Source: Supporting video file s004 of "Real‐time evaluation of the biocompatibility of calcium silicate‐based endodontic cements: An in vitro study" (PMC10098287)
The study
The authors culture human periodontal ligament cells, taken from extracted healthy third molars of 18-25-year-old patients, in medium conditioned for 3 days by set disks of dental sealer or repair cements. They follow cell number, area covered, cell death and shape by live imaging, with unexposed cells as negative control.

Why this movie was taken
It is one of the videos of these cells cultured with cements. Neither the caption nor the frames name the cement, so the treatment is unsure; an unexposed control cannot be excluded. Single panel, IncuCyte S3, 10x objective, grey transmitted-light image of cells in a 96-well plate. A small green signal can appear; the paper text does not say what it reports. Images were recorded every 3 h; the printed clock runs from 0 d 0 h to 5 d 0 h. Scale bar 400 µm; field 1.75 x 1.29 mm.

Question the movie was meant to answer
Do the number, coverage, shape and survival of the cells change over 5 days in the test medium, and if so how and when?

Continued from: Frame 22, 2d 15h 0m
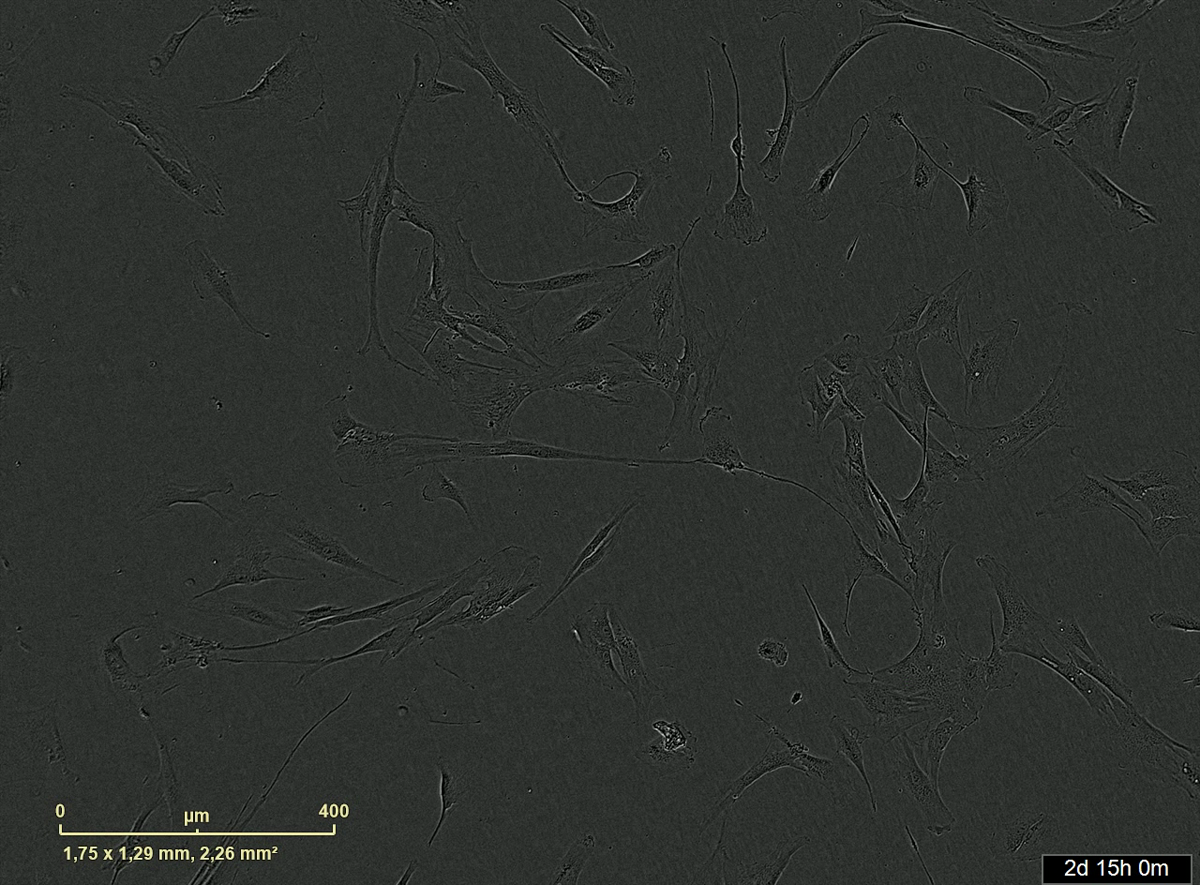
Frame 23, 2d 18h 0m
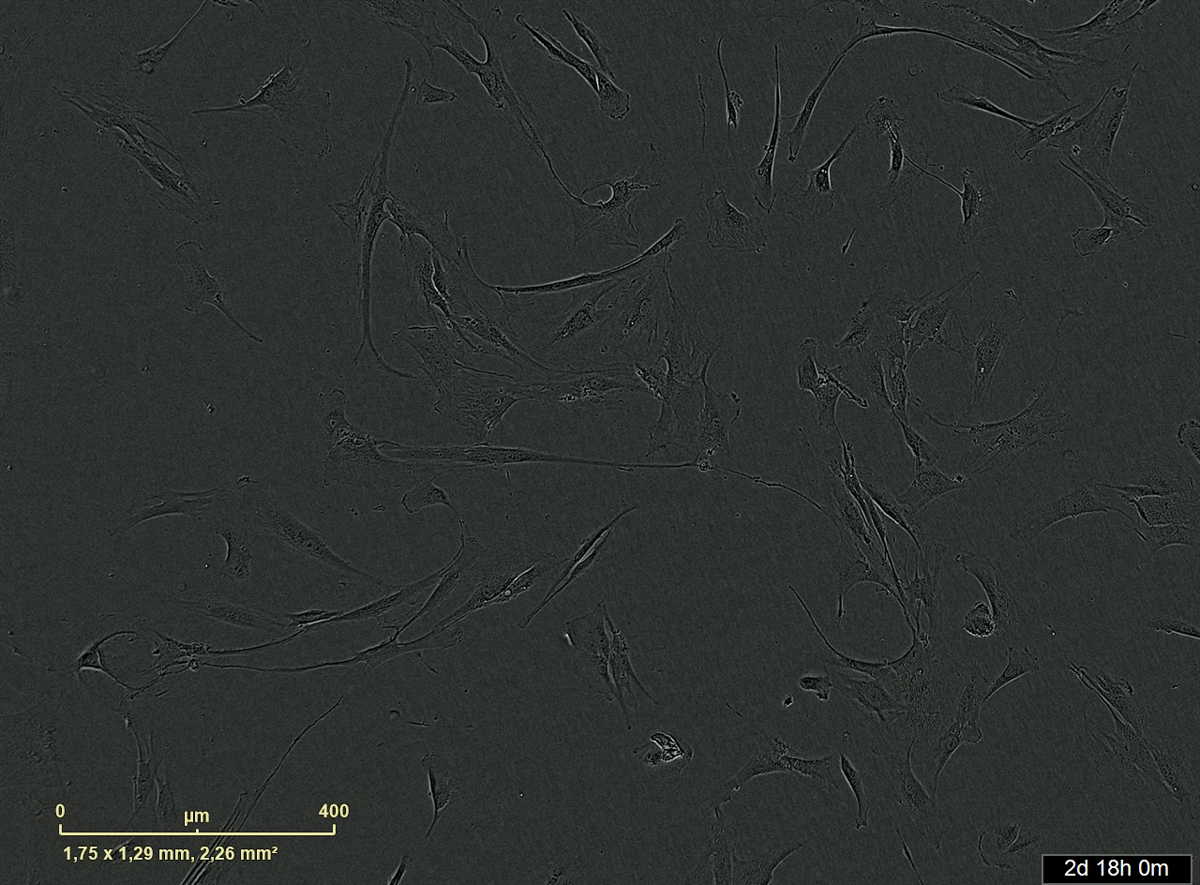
The cells are breaking some of the links they had just made, so the network is temporary: traction and adhesion turnover continue, without lasting cohesion. The node cell shrinks to a small bead on the still-stretched central fibre while a ruffled cell lies just above; either the node cell has contracted where it was, or most of its body has moved up. In both cases the fibre holds, which suggests the cell had attached to the fibre rather than formed an essential link in it. Near the arc, a spindle's body has shifted to the group's margin while its rear stays anchored as a thin tail, as expected when the cell body advances before rear adhesions release. On the far side, the group has parted from its neighbouring strand.

A compact cell has apparently moved roughly 75 µm to the group, though passive drift is possible. A rounded, ruffled body has appeared beside a curved cell; contraction, mitotic rounding or early injury all fit. The rough clump persists. Coverage changes little over 3 h but remains nearly twice that at the start.

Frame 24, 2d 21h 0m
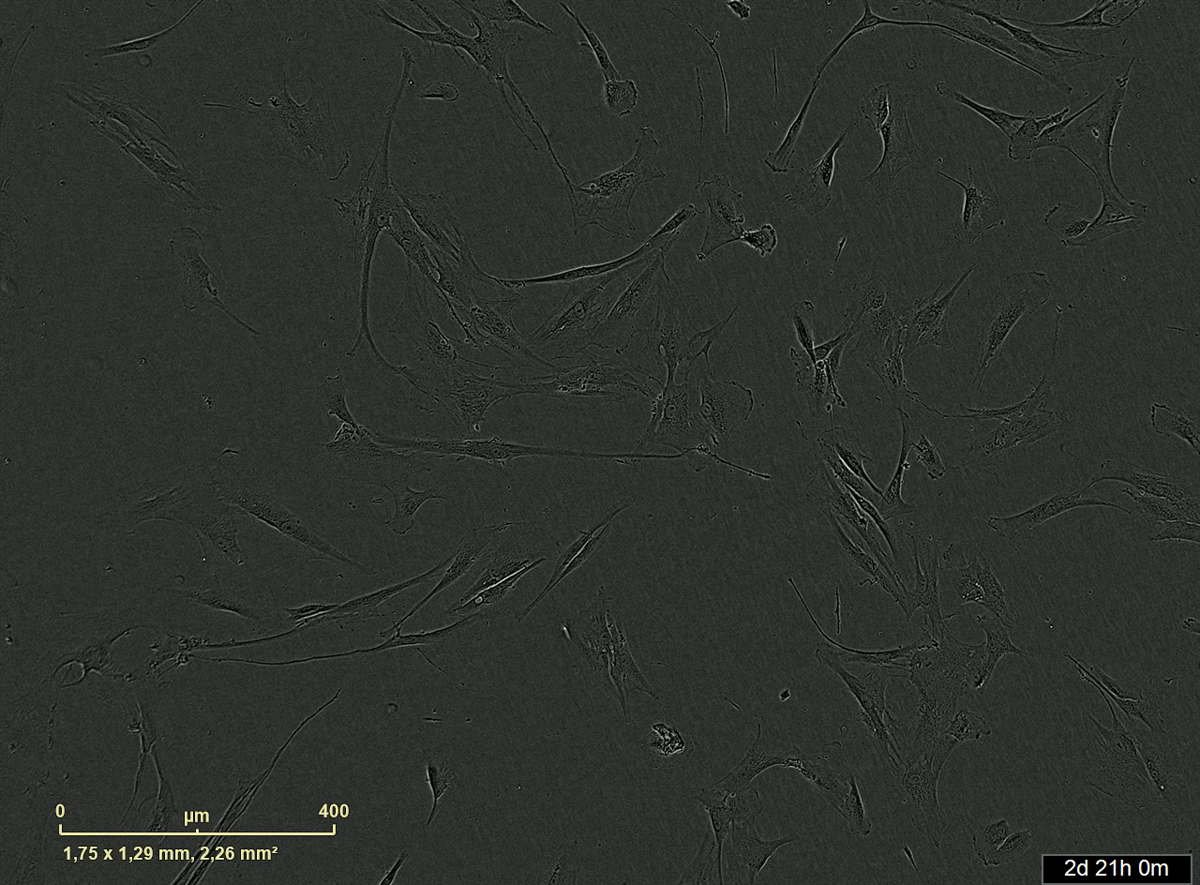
The cells are releasing their rear ends and re-spreading, which shows that adhesion turnover is still working late on day three. The central fibre's far tip has let go and recoiled roughly 90 µm toward the bead, ending blunt. This is expected when a stretched process under actomyosin tension loses its last adhesion. The bead stays in place, so it probably still marks an anchoring point.

The rounded, ruffled body is gone, and a flat, granular cell now lies close by. If it is the same cell, it re-spread, making early injury less likely; no pair of daughters is clear.

Near the top, the link between two tailed cells has parted, and a curled cell has opened into a broad lamella. A spindle has left its position but not its tail, a straight thread well over 100 µm long that stays behind, while a compact, ruffled cell now touches a flat neighbour about 120 µm away, probably the same cell in contraction. The rough clump persists with only a thin rim. Covered area, about 27% of the field, is now twice that at the start, with no spreading loss.

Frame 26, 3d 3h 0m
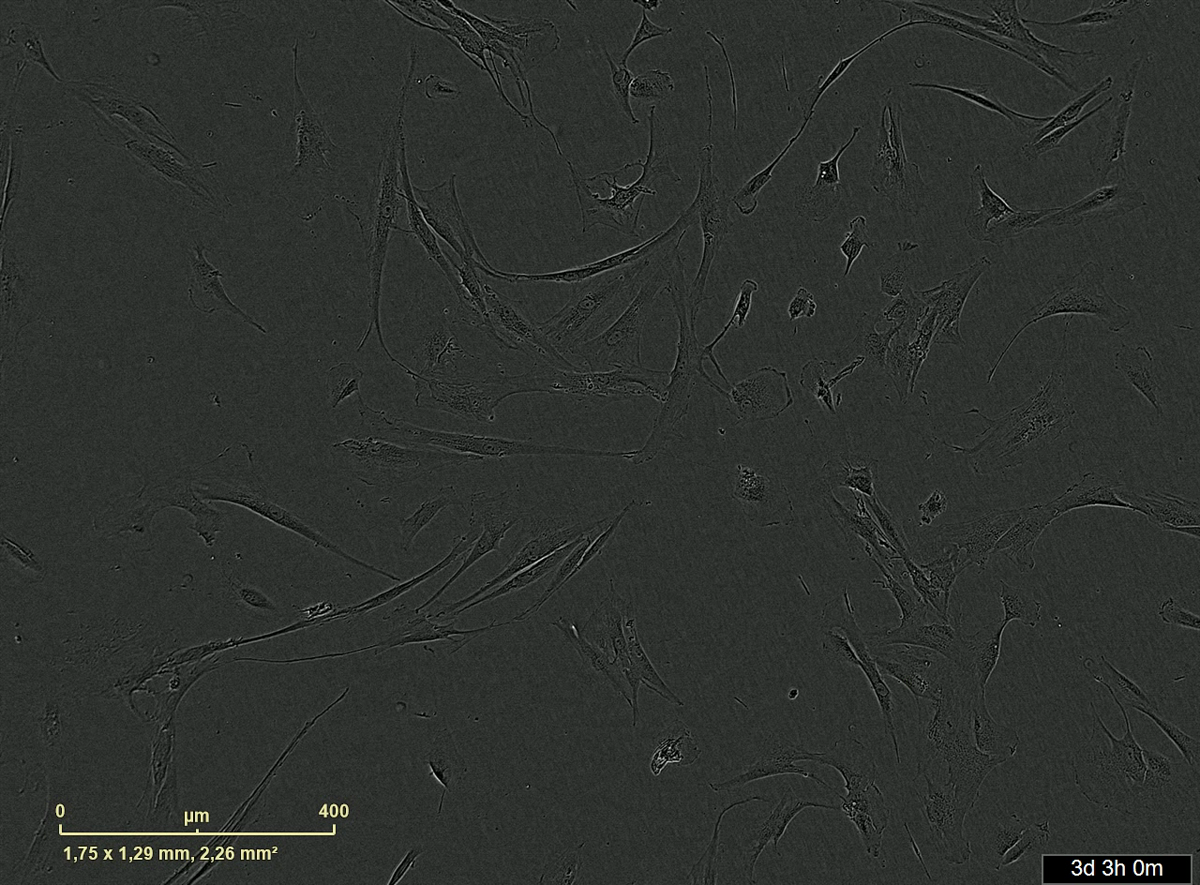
The cells are dispersing from tight contacts while rebuilding others, so protrusion and rear release remain vigorous at three days. The bead on the central fibre first spreads into a flat, granular cell by 3d 0h, then lies free about 70 µm from its earlier place by 3d 3h. The node cell had therefore probably contracted on the fibre and then re-spread, rather than leaving it. The fibre's freed end now meets a tall spindle.

Nearby, a clump of compact cells separates within 3 h into a spindle, a fan-shaped cell and a rougher body, which by 3d 3h apparently has arms. Such scattering would fit weak cohesion or contact inhibition of locomotion, well known in fibroblasts. The compact, ruffled cell also leaves its flat neighbour, which apparently elongates at the arc's tip.

The lower strand instead gains parallel spindles, while a rough body of unknown origin appears on it. Several cells remain compact, but there is no widespread death, and covered area holds at about 27% of the field, twice the starting value.

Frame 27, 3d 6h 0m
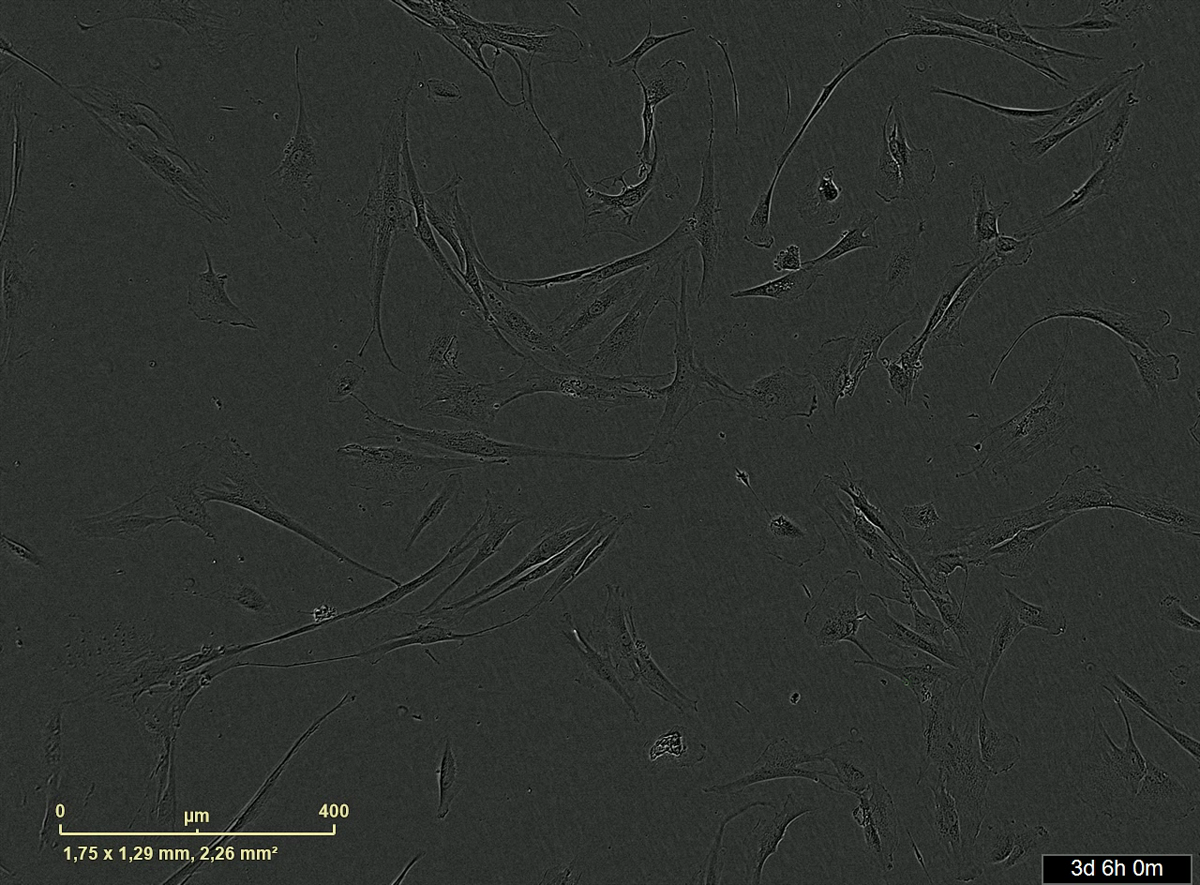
The cells are converting compact shapes back into elongated, polarised ones, so actin-driven protrusion and body contraction still work. On the side facing the scattered clump, two compact cells have apparently become spindles that now touch, with a rough body against them; at 3 h sampling their identities are inferred. Part of the clump has regrouped: two parallel cells stretch roughly 200 µm up to the neighbours above, so its dispersal was partly reversible. Near the top, the link between the tailed and branched cells has re-formed as a thick strand.

Below the arc, a granular cell has moved roughly 80 µm, leaving a small star-shaped piece at its former site on a thin tether, as expected when the rear adhesion outlasts the body's advance.

One tailed cell has instead lost its process and become dense above a thin skirt; contraction, mitotic rounding or early injury all fit. The rough clump persists. No spreading death is visible, and covered area, about 28% of the field, stays about twice that at the start.

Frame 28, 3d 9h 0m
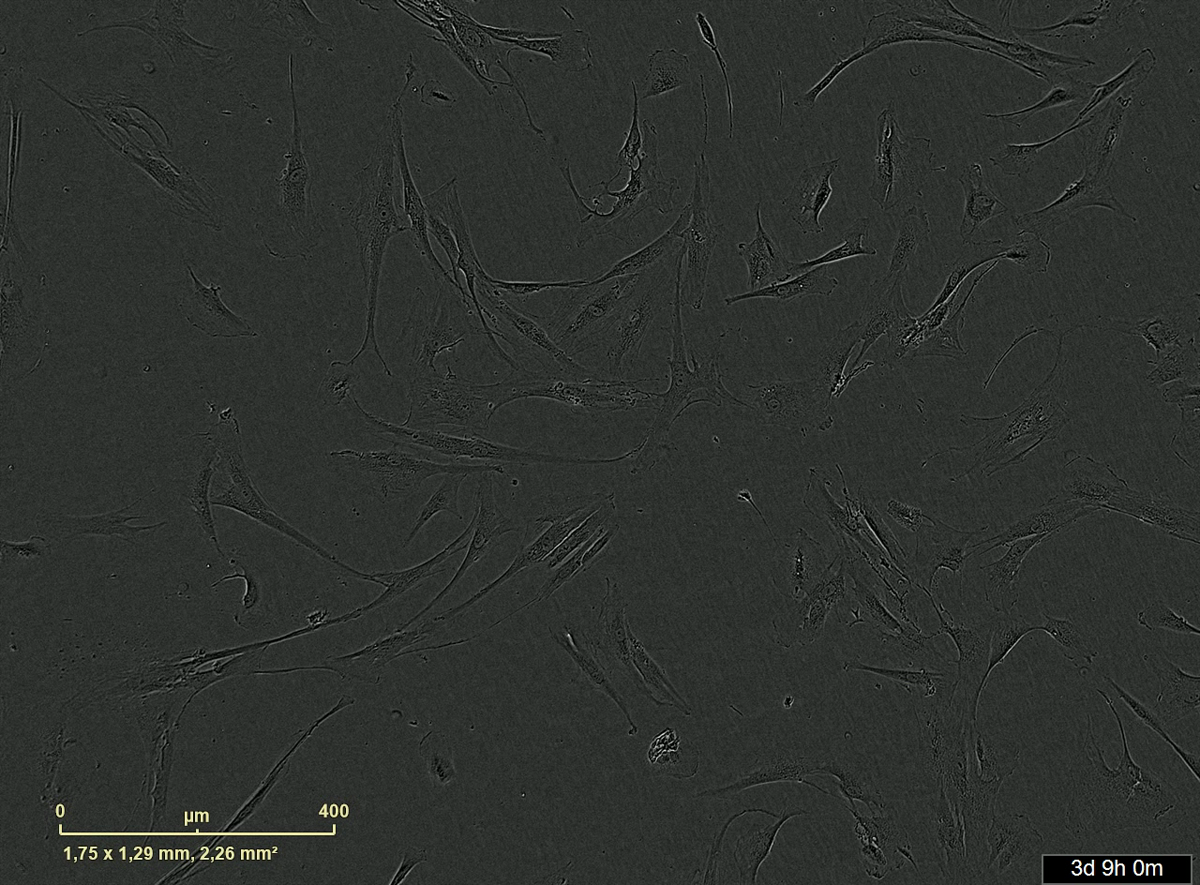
The cells are turning long tethers and compact shapes back into spread ones, so adhesion release and actin-driven re-spreading still work after 3 d 6 h. The dense cell above its thin skirt is now a single flat cell with a lamella. That makes lethal injury unlikely; no daughters are visible, so contraction fits better than mitosis.

Beside it, the roughly 200 µm process from the upper group has lost its lower hold and now ends blunt near that group, as expected when a tensed adhesion fails. A spread, pointed cell now lies by the two touching spindles, where the process's granular foot and the rough body had been. Either could have become it, so the rough body was possibly a living, contracted cell.

The star-shaped piece keeps its thread but the granular cell has left, so it is probably a torn-off remnant. Another spindle has become compact, and the rough clump shows a thin rim again. Covered area, near 29% of the field, is a little over twice that at the start, so slow growth continues.

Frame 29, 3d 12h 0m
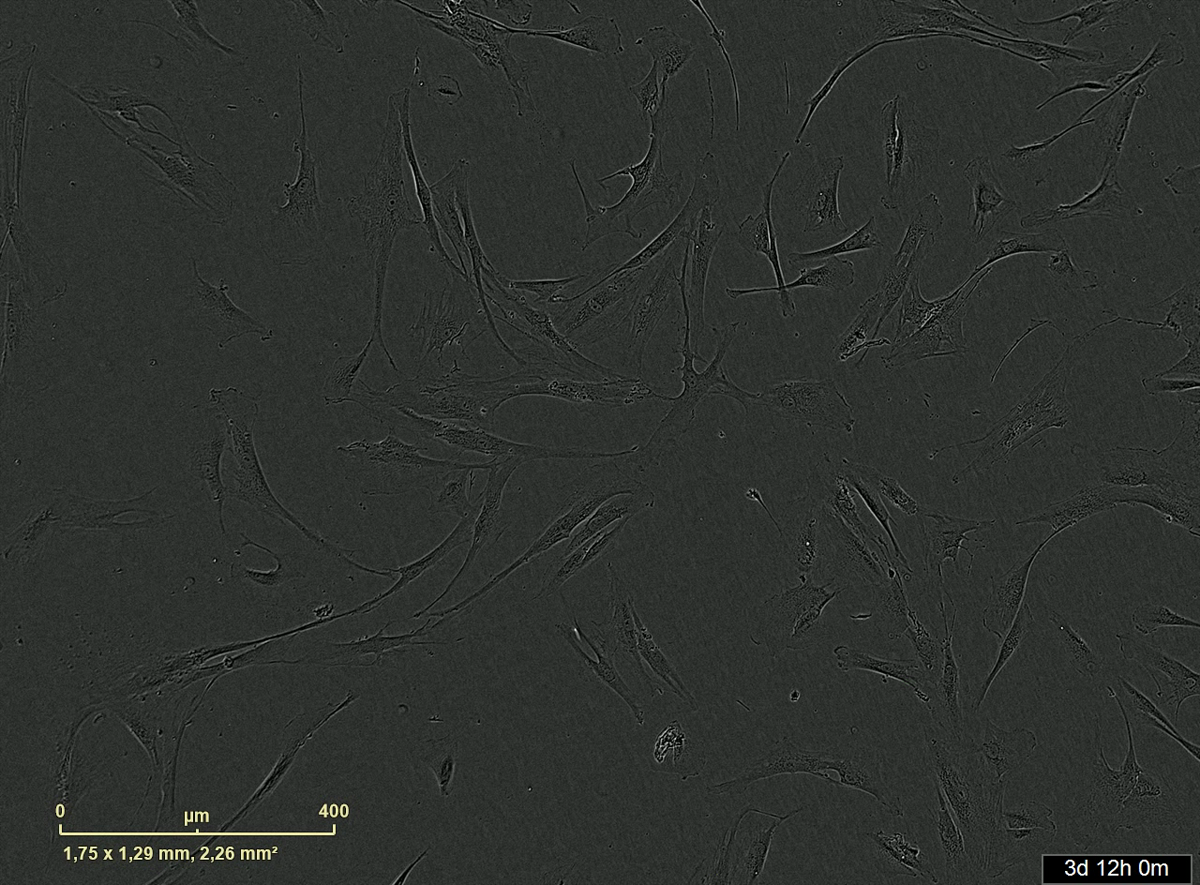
The cells are polarising again, advancing at the front while the rest of the body is drawn in, so Rac/Arp2/3-type protrusion and myosin contraction probably remain coupled. The three-spindle bundle below the arc pushes its broad front roughly 50 µm into bare surface and stays parallel, as expected for migration with contact guidance. Beside the touching spindles, the pointed cell's place now holds a spindle over 200 µm long next to a flat, ruffled body. This could be one stretched cell or an incoming neighbour lying over it. The long cell crosses the tail of one touching spindle, and that pair has parted.

Nearby, a dense, granular cell end has opened into a broad, web-like lamella, which fits recovery from contraction rather than fatal injury. The star-shaped piece keeps its thread without spreading, further supporting a torn-off remnant. The rough clump persists. Over these 3 h shapes change much more than coverage, which stays near 29% of the field, with no spreading loss.

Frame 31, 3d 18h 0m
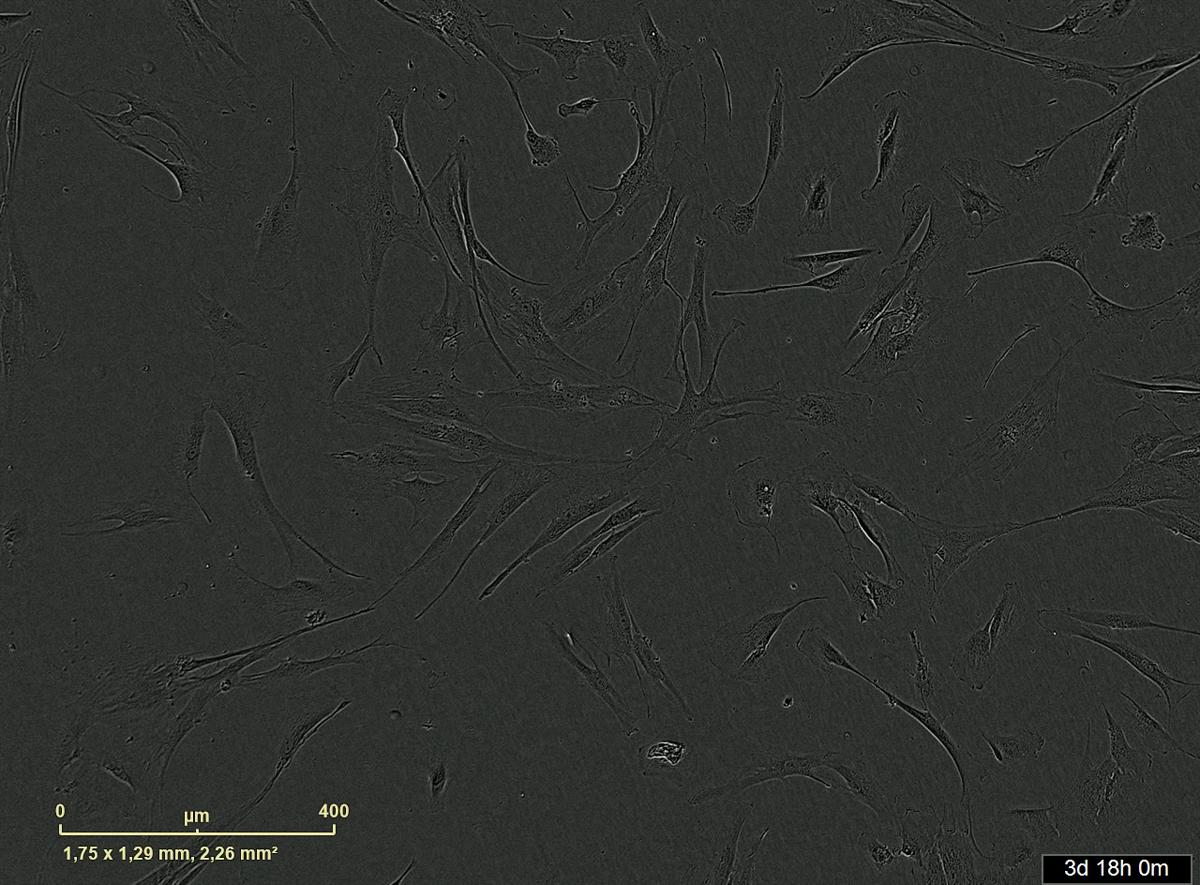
The cells are still letting go at one end while reaching out at the other, so adhesion turnover and contractility remain coupled into day four. The leading spindle of the bundle below the arc keeps its tail until 3d 15h, then releases it and shortens it by roughly 80 µm, as expected when the rear adhesion fails under tension. The long cell shifts about 120 µm off its neighbour's tail, and the two spindles it had crossed lie parallel again. The web-like cell loses its arched neighbour, whose process now ends blunt, while another bridge forms lower down.

The star-shaped piece and its thread are gone; a thin, flat cell with a granular core lies there. I was too sure of a torn-off remnant: it may have re-spread, or the nearby granular cell may have returned over it.

One ruffled, compact cell has appeared near the edge, from contraction or early injury. Covered area edges up to about 31% of the field.

